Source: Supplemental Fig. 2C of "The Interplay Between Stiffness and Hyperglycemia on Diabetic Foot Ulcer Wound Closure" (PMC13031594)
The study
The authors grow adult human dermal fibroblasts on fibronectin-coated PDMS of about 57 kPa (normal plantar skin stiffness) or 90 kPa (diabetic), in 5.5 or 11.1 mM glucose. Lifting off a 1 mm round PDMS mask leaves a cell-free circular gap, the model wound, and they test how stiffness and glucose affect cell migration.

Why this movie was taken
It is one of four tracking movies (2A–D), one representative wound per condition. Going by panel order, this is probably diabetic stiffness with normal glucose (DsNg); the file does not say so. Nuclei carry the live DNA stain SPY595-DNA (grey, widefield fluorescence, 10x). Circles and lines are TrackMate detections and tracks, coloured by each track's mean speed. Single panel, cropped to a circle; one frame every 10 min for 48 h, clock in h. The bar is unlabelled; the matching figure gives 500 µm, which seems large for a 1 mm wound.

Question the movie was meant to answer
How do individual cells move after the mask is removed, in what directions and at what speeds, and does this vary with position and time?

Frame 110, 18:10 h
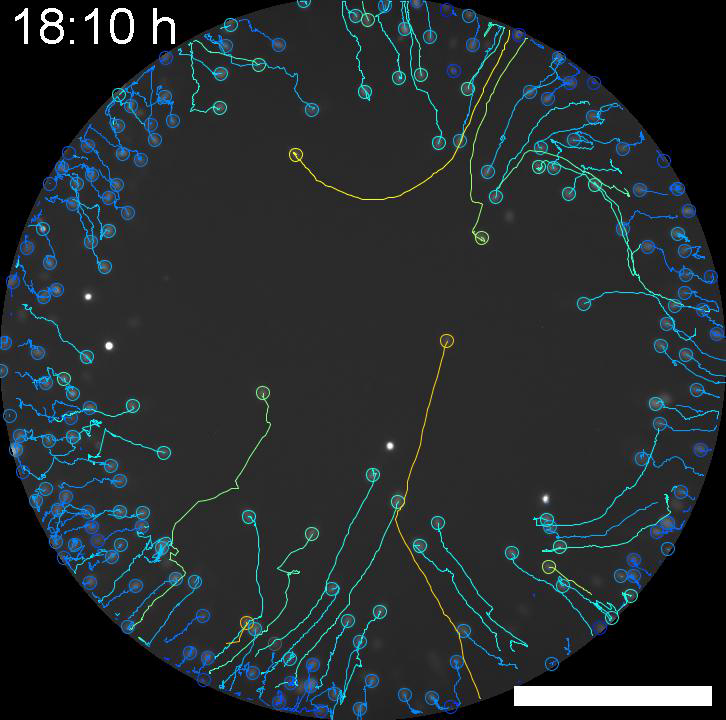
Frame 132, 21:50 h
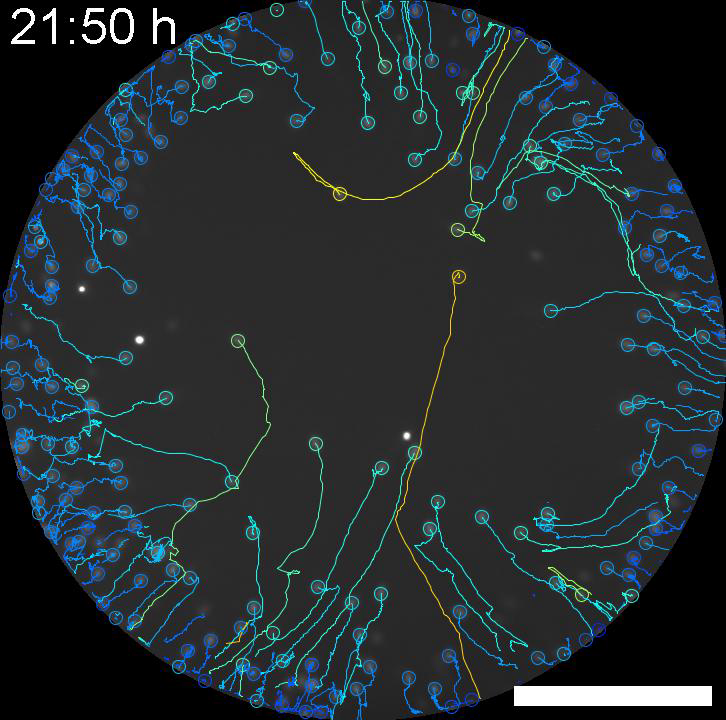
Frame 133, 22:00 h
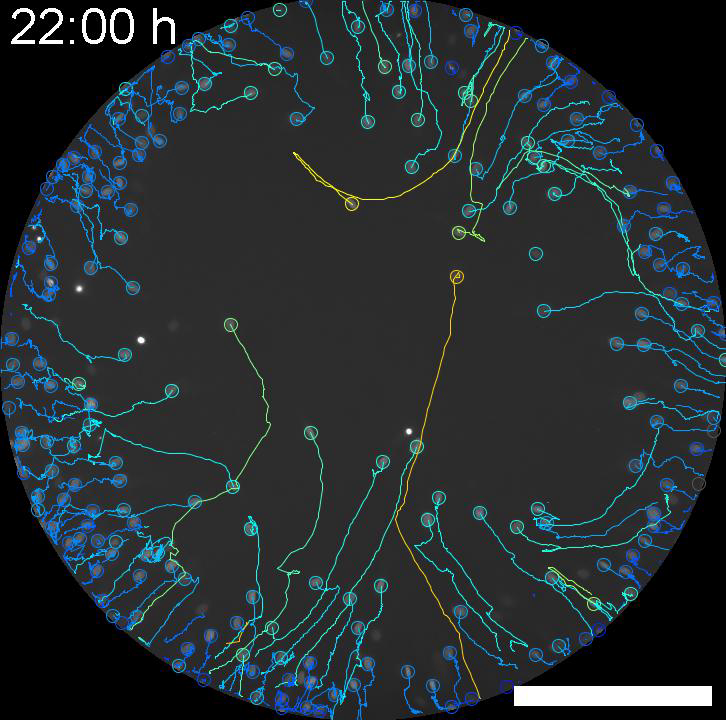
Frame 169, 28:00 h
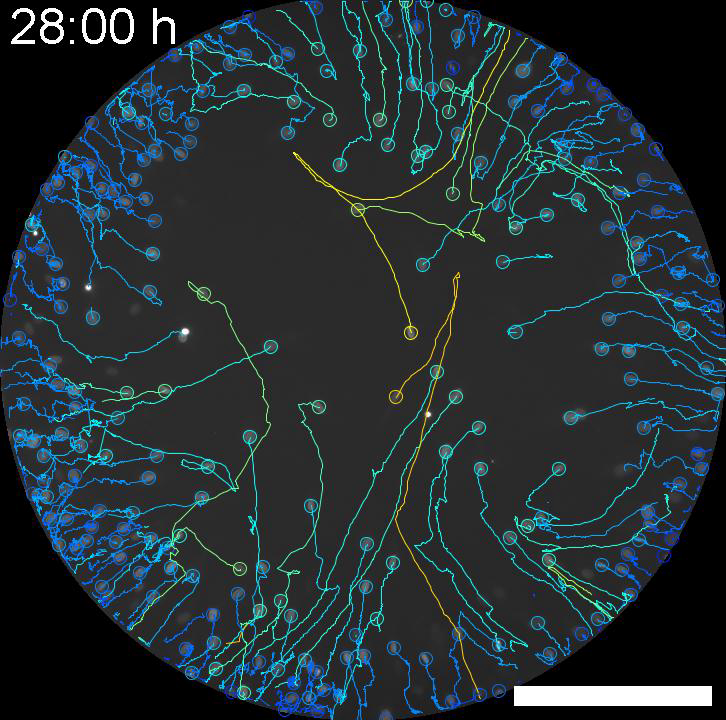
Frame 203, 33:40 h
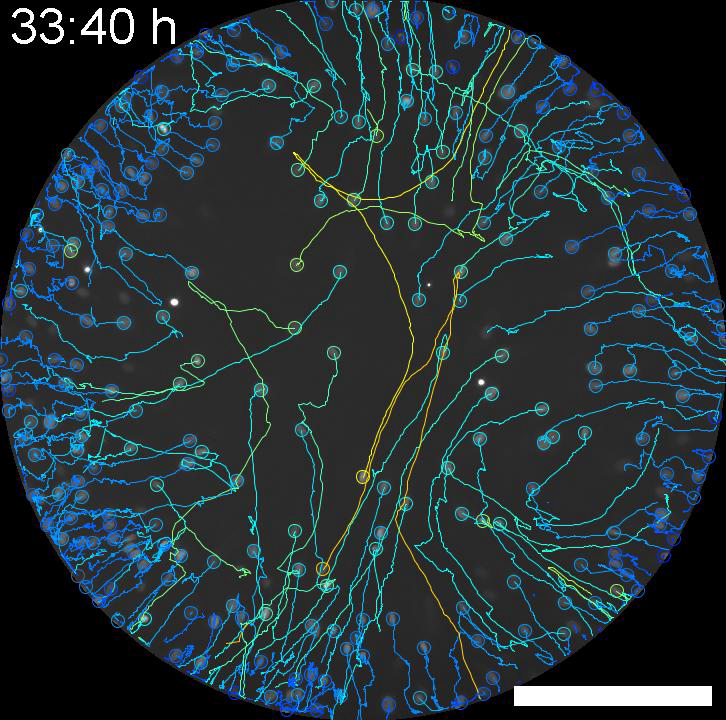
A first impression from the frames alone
Three fibroblasts turn, reverse or linger at the same spot many hours apart. Seen: the breakaway makes a sharp bend at about 12-13:40 h and leaves. A left-rim cell then crosses open space to within about a nuclear diameter of the bend (about 21:50-23:10 h), and by 24:40 h has turned back. A second rim cell, already on the breakaway's old path near 22:00 h, reaches the same bend by about 31:30 h, lingers to about 34 h, then continues inward close to the old path until about 38 h. The notes describe trail-following only for the two leaders. Inference: either the first cell left matrix, remodelled fibronectin or residue that still steers cells 10-20 h later, or a fixed substrate feature is there (fibronectin patch, scratch, stiffness defect). The opposite responses, reversal and following, could depend on approach angle. Chance crossing and contact between the two later cells, which are close near 22:00-24:40 h, remain possible.

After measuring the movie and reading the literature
Fibroblasts meet at one spot; possibly collisions
Three wound-closing skin cells really did bend, turn back and pause at the same point hours apart; for the two later cells neighbours were close enough to collide, but cell bodies were not visible, and a weak effect of older paths on turning in two of four movies means path memory is not excluded.

The first reader saw correctly: all three events are there. A fast breakaway fibroblast turns at one point near 12-13 h. At about 22 h a left-rim cell comes within 3 px of it and goes back. A second rim cell, on the breakaway's old path since about 22 h, lingers at the bend from about 31 to 34 h and continues inward. It stays 1-5 px from the old path for about fifteen hours. Stage drift was negligible.

Did the ground or the neighbours steer them? This movie shows only nuclei, so neither contact nor matrix can be seen, and the cause is inferred. For two of the three events neighbours are a good candidate. When the first rim cell reverses, two nuclei are about 60 um away, in a cell type whose arms reach perhaps 185 um. One cell reverses, one stalls for about five hours, and the third, which had backed up, advances once the visitor has gone. While the second rim cell lingers, another nucleus is 34-38 px ahead, and it moves on after that cell withdraws. The original bend has no nucleus within 94 px and is unexplained.

Across cells the evidence is mixed. With a nucleus ahead, stopping or turning is more likely in this movie and strongly in 2D; in 2A and 2B the sign is the same but the interval includes zero. Only 19 of 36 reversals here had a nucleus ahead within 50 px, against 15 expected.

Older paths also count in two of four movies. Adjusted for neighbours, turning near paths at least six hours old rises by 0.085 here and 0.069 in 2D, more than near any rotated control path, but not in 2A or 2B. Removing possible fragments of the same cell leaves 0.064 and 0.066; once the path's owner is more than 80 px away, 0.061 and 0.023 remain, with intervals touching zero. Cells here did not reuse old paths more than chance (0.115 against 0.105). The second rim cell's overlap is the longest of 63, yet longer ones occur in three of six rotated sets. In the other three movies average overlap exceeds every rotation, perhaps through crowded streams.

The source paper describes 'cell collision guidance' with one phase example of three collisions. Long-lived footprints and fibroblast membrane tracks are published. Collision remains the likeliest reading of the two later events, at about 60%; a trail or fixed site is weaker but not excluded. Membrane and fibronectin labels in this assay would decide.

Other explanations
(A) Trail left by an earlier cell: about 20% as a contributor. For: cell 2's 1-5 px match, the longest overlap of 63 interior tracks, 54 px. Neighbour-adjusted stop/turn near old paths is up 0.085 (0.023-0.143) here and 0.069 (0.021-0.121) in 2D, above all 8 rotated-path controls in each (maxima 0.045, 0.056); raw, it is higher near trails in every neighbour bin here. After removing possible fragments of the same cell: 0.064 (0.016-0.119) and 0.066 (0.013-0.122); with the path's owner more than 80 px away: 0.061 (-0.003-0.120) and 0.023 (-0.040-0.094). Reversals near old trails: 11 of 36 here (6.9 expected), 23 of 69 in 2D (16.3). In 2A, 2B and 2D mean path overlap exceeds all 6 rotations (18.4, 10.4, 14.2 vs maxima 16.0, 8.5, 13.8), and path reuse in 2D is 0.196 vs 0.118, range 0.073-0.162; crowded streaming may cause both. In 2B, with no neighbour ahead, turning is 0.367 near trails vs 0.138, but n=30 samples. Against: no effect in 2A (-0.001) or 2B (0.048, within controls); reversals there 20/75 (23.7 expected) and 3/24 (4.2). Path reuse here is chance-level (0.115 vs 0.105; lone cells 0.006 vs 0.053), mean overlap is within controls, and overlaps >=55 px occur in 3 of 6 rotations.
(B) Fixed substrate feature: about 8%. It would also produce 'turning near old trails'; the surface was not imaged. Track 63 passes about 18 px away quickly.
(C) Chance crossing without contact: about 10%.
(D) Drift or tracking error: about 2%.

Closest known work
Nearest: PMC13031594 (source; opened): collision-driven direction changes in the same cells and assay; one example, DsDg, with phase contrast. PMC8257581 (opened, passages): cells leave long-lived footprints that determine their own future path; single cells on micropatterns, collective effects left to the future. PMC10431708 (opened, passages): cancer-associated fibroblasts leave membranous tracks stable for days that cancer cells follow; here both would be dermal fibroblasts and no track is imaged. PMC10198726 (search abstract only): leader neural crest cells remodel fibronectin for trailing cells. PMC3773336, PMC4761371 (search abstracts only): contact inhibition of locomotion. Left as new: only the three-event coincidence and a weak, inconsistent turn excess near old paths (2 of 4 movies).

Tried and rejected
Two earlier circle detectors, replaced by a learned template. Registering phase movie 1C to this wound: no consistent offset, so not used. Speed calibration: my tracks are fragmented. Drift rejected. My first draft's claims that neighbours matter within 80 px in all four movies, and that no other movie shows path reuse, did not survive checking checks and running checks. Limits: one wound per condition; crowded rim cells are missed; intervals resample tracks; several comparisons were made without correction.

